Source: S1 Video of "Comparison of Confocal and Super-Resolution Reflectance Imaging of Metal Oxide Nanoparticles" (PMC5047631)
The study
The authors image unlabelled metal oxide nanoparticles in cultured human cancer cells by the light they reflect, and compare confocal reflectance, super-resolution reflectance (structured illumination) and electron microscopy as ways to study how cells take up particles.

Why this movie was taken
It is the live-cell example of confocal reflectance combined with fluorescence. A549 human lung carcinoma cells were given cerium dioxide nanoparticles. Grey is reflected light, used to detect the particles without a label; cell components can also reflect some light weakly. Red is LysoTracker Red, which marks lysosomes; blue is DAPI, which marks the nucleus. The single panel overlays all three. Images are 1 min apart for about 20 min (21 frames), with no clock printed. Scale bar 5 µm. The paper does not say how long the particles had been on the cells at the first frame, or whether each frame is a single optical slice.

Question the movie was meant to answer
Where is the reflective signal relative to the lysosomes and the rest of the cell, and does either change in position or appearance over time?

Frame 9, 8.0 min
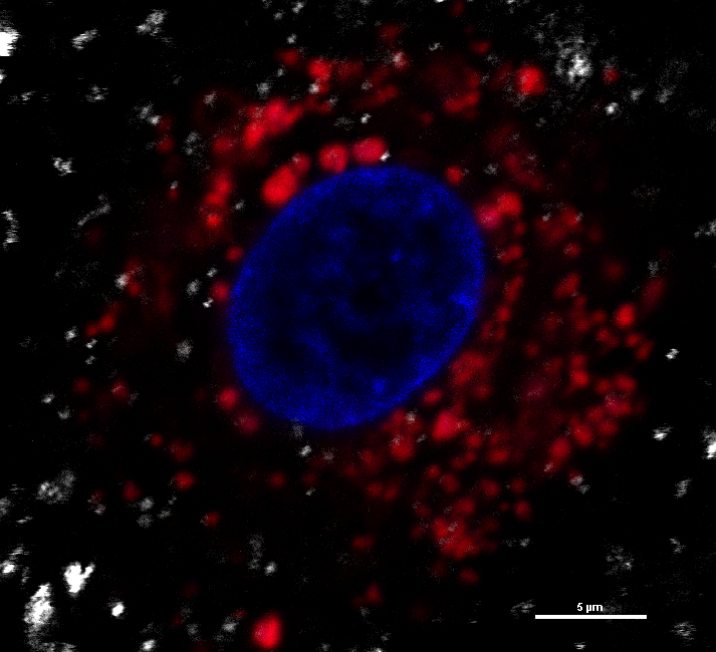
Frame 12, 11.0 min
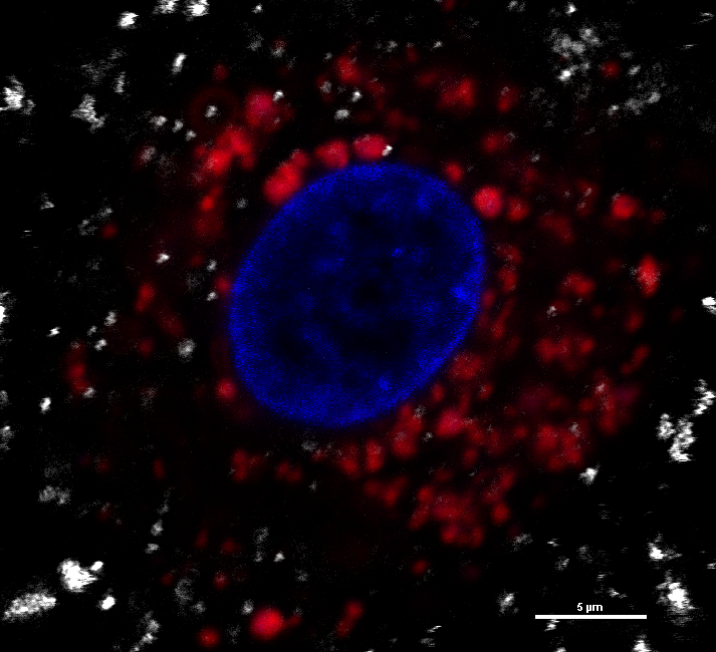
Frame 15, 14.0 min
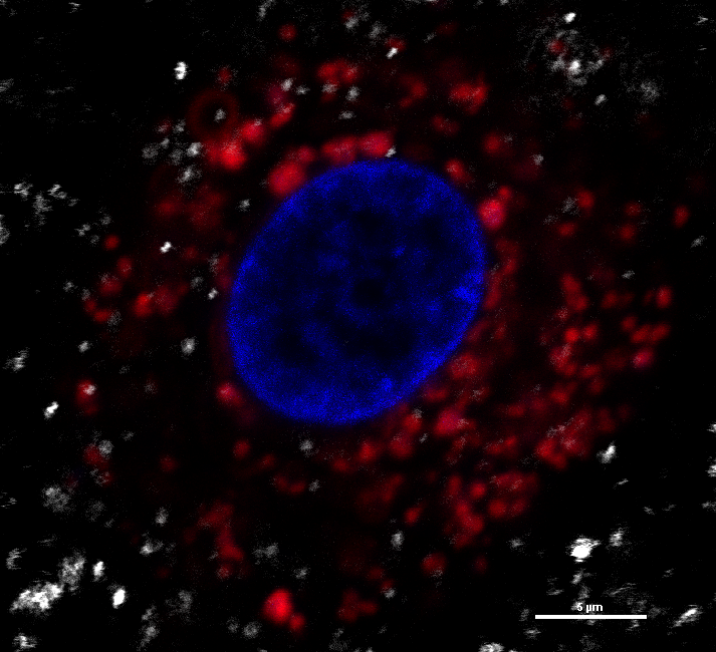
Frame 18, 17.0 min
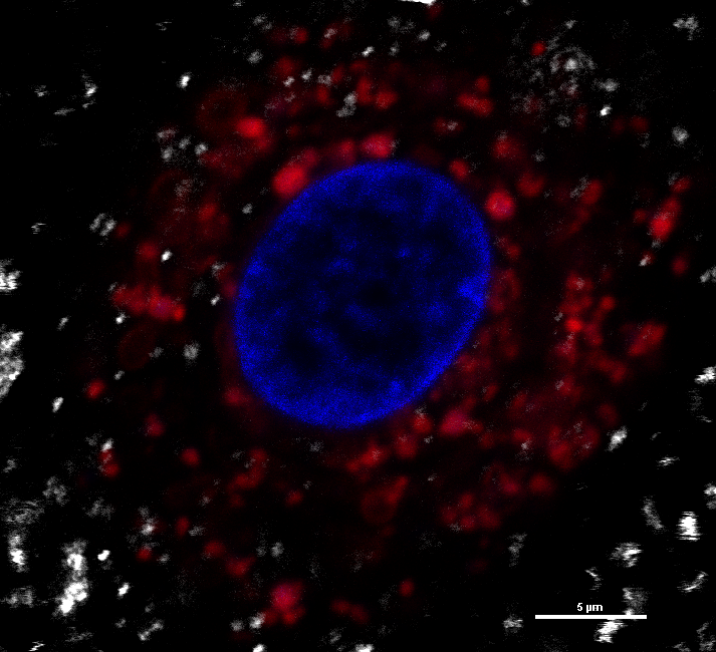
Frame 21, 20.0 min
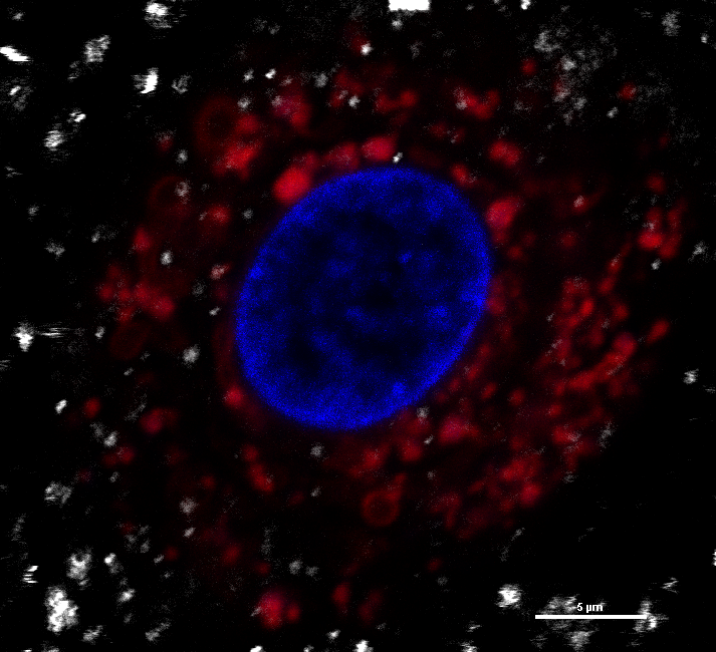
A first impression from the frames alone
A long-lived edge reflector sits still, then creeps along the lysosome-field margin and dims. Seen: a reflector keeps nearly the same place at the outer edge from about 4 to 12 min. It then moves in unequal steps in one general direction along that edge, by roughly 2 µm in total by eye, between 12 and 20 min. It is dimmer at 18-20 min, when field-edge lysosomes lie against it. The nucleus shifts far less, so drift does not explain the move. Note 8 read this object as nearly fixed over a shorter window; over the longer window the motion looks directed while neighbouring agglomerates turn over. Known: surface-bound particles in other cells can be carried by cortical actin flow or filopodia before uptake. Inference: this may be an adherent agglomerate moved by the cortex, perhaps being wrapped or drawn out of the focal plane. A passing agglomerate could also have replaced it, most plausibly at the large 12-13 min step.

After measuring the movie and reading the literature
A particle clump shifts twice along cell edge
One clump of reflective nanoparticles stayed at the edge of a lung cancer cell's lysosome-rich area for about eight minutes, then shifted about 2 micrometres along that edge, mostly in two jumps, and faded; the movie cannot show what moved it or whether the cell was swallowing it.

Nothing in this movie can test the cause: it has no membrane or actin label, no z-stack and no companion movie. What follows concerns one object in one cell.

Cerium dioxide clumps surround a single A549 cell. At its lower right flank, at the rim of the lysosome-rich area, one clump can be followed from frame 5 to the end. It stays within a few hundred nanometres for eight minutes (net 0.35 µm), then ends 2.1 µm away along the rim. The first reader had distance and timing right. 'Creeps' is less apt: it moves 1.03 µm between frames 13 and 14 and 0.79 µm between 17 and 18, with dwells between. Its distance from the nucleus hardly changes until it fades, when it lies about 0.5 µm farther in.

Is it one object? Three resting places fill one after another, each emptying as the next fills. Near the margin a fresh bright clump turns up within reach in only 5% of point-frames, against 20% farther out. The elongated shape persists from frame 14 on. Against this, the shape changes at the first hop and matching there is no better than between many unrelated clumps. I put one object at about 85%. Drift is excluded: inner reflectors do not jump with it and the nucleus moves only about 5 px.

Several results went against a directed, cell-driven reading. Steps of these lengths in random directions give as large a shift 11% of the time, and the object was picked because it moved. An automated search found dwell-then-shift in 3 of 14 long-lived margin tracks, 0 of 8 outer and 1 of 10 inner ones, but two of the three are unreliable links among crowded clumps. So the clean count is 1 of 14. Retrograde flow would also carry it inward, not along the edge.

The fading is real and not global, but the clump dimmed and recovered at frames 9-10. Leaving the thin optical slice or turning is simpler than wrapping.

The paper does not report it in the passages read. S4 Fig apparently shows this clump, unmarked. The nearest paper opened tracks gold nanoparticles probably moving on the outside of cells (PMC5249096); virus work shows confinement mixed with drift (PMC2518865). This is one under-sampled example of familiar behaviour. Seconds-scale z-stacks with membrane and actin labels would be needed to go further.

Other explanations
1. Replacement by a second agglomerate, most plausibly at 13->14: about 15%. For: shape change; dense mobile clumps farther out (19.9% fresh arrivals per point-frame); time-shuffled linking still yields 16-step chains 12% of the time in the nearer zone. Against: 5.0% arrival rate at the margin and simultaneous vacancy.
2. Unattached settled clump moved by diffusion or medium flow: about 20%. For: direction not significant. Against: eight-minute dwell; 0 of 8 long-lived outer clumps show the same pattern, though outside clumps rarely last long enough to compare.
3. Intracellular vesicle at the periphery: about 13%. For: red abuts or overlaps in several frames (6, 9, 10, 20, 21); 1 of 10 inner tracks shows the pattern. Against: little red in the spot in most frames. Cell boundary unlabelled.
4. Stage drift, cell translation or nuclear rotation: about 2%.
For the dimming alone: focus or orientation change about 70%; the paper says shape and orientation alter reflected light. Local margin movement is not well testable: the red edge wanders by tens of px without a matching trend.

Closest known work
Nearest: PMC5249096 (opened passages): label-free dark-field tracking of gold nanoparticles on V79 cells; directed phases judged most likely on the outer membrane, driving force unknown. Same: light-scattering particle, mixed motion types, inside/outside not resolved. Differs: particle, cell, fast sampling.
PMC2518865 (opened passages): HPV-16 particles on HeLa/HaCaT show confinement, slow drift and directed actin-dependent transport (2±1 µm/min in HaCaT), inward; here motion is along the margin, 1 min apart, no drug test.
PMC3236302 (opened passages): gold nanoparticles on CL1-0 lung cancer and HeLa cells move toward cell centre or top; large ones stay on the membrane.
PMC2777510 (opened passages): review; diffusion, drift and confinement are general membrane behaviours.
PMC2910478 (opened passages): lateral filopodia move along the edge; possible but untested carrier.
Left as new: only the particle/cell pairing (CeO2 clump at an A549 margin) and the along-edge path, in one object.

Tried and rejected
Directed motion: not significant, P = 0.11 and 0.19. Mean squared displacement of frames 14-21 rises faster than lag but is set by one hop. Patch matching: does not settle identity at 13->14. Chain linking versus shuffled frames: not decisive alone. A wider margin phenomenon: 3 of 14 automated, but two are unreliable links among crowded clumps, leaving 1 of 14. Stage drift and rotation rejected. Wrapping as cause of dimming not supported. Extension to frames 1-4 not accepted: nothing detected nearby in frame 3. First nucleus registration failed on a library argument, redone in a check.

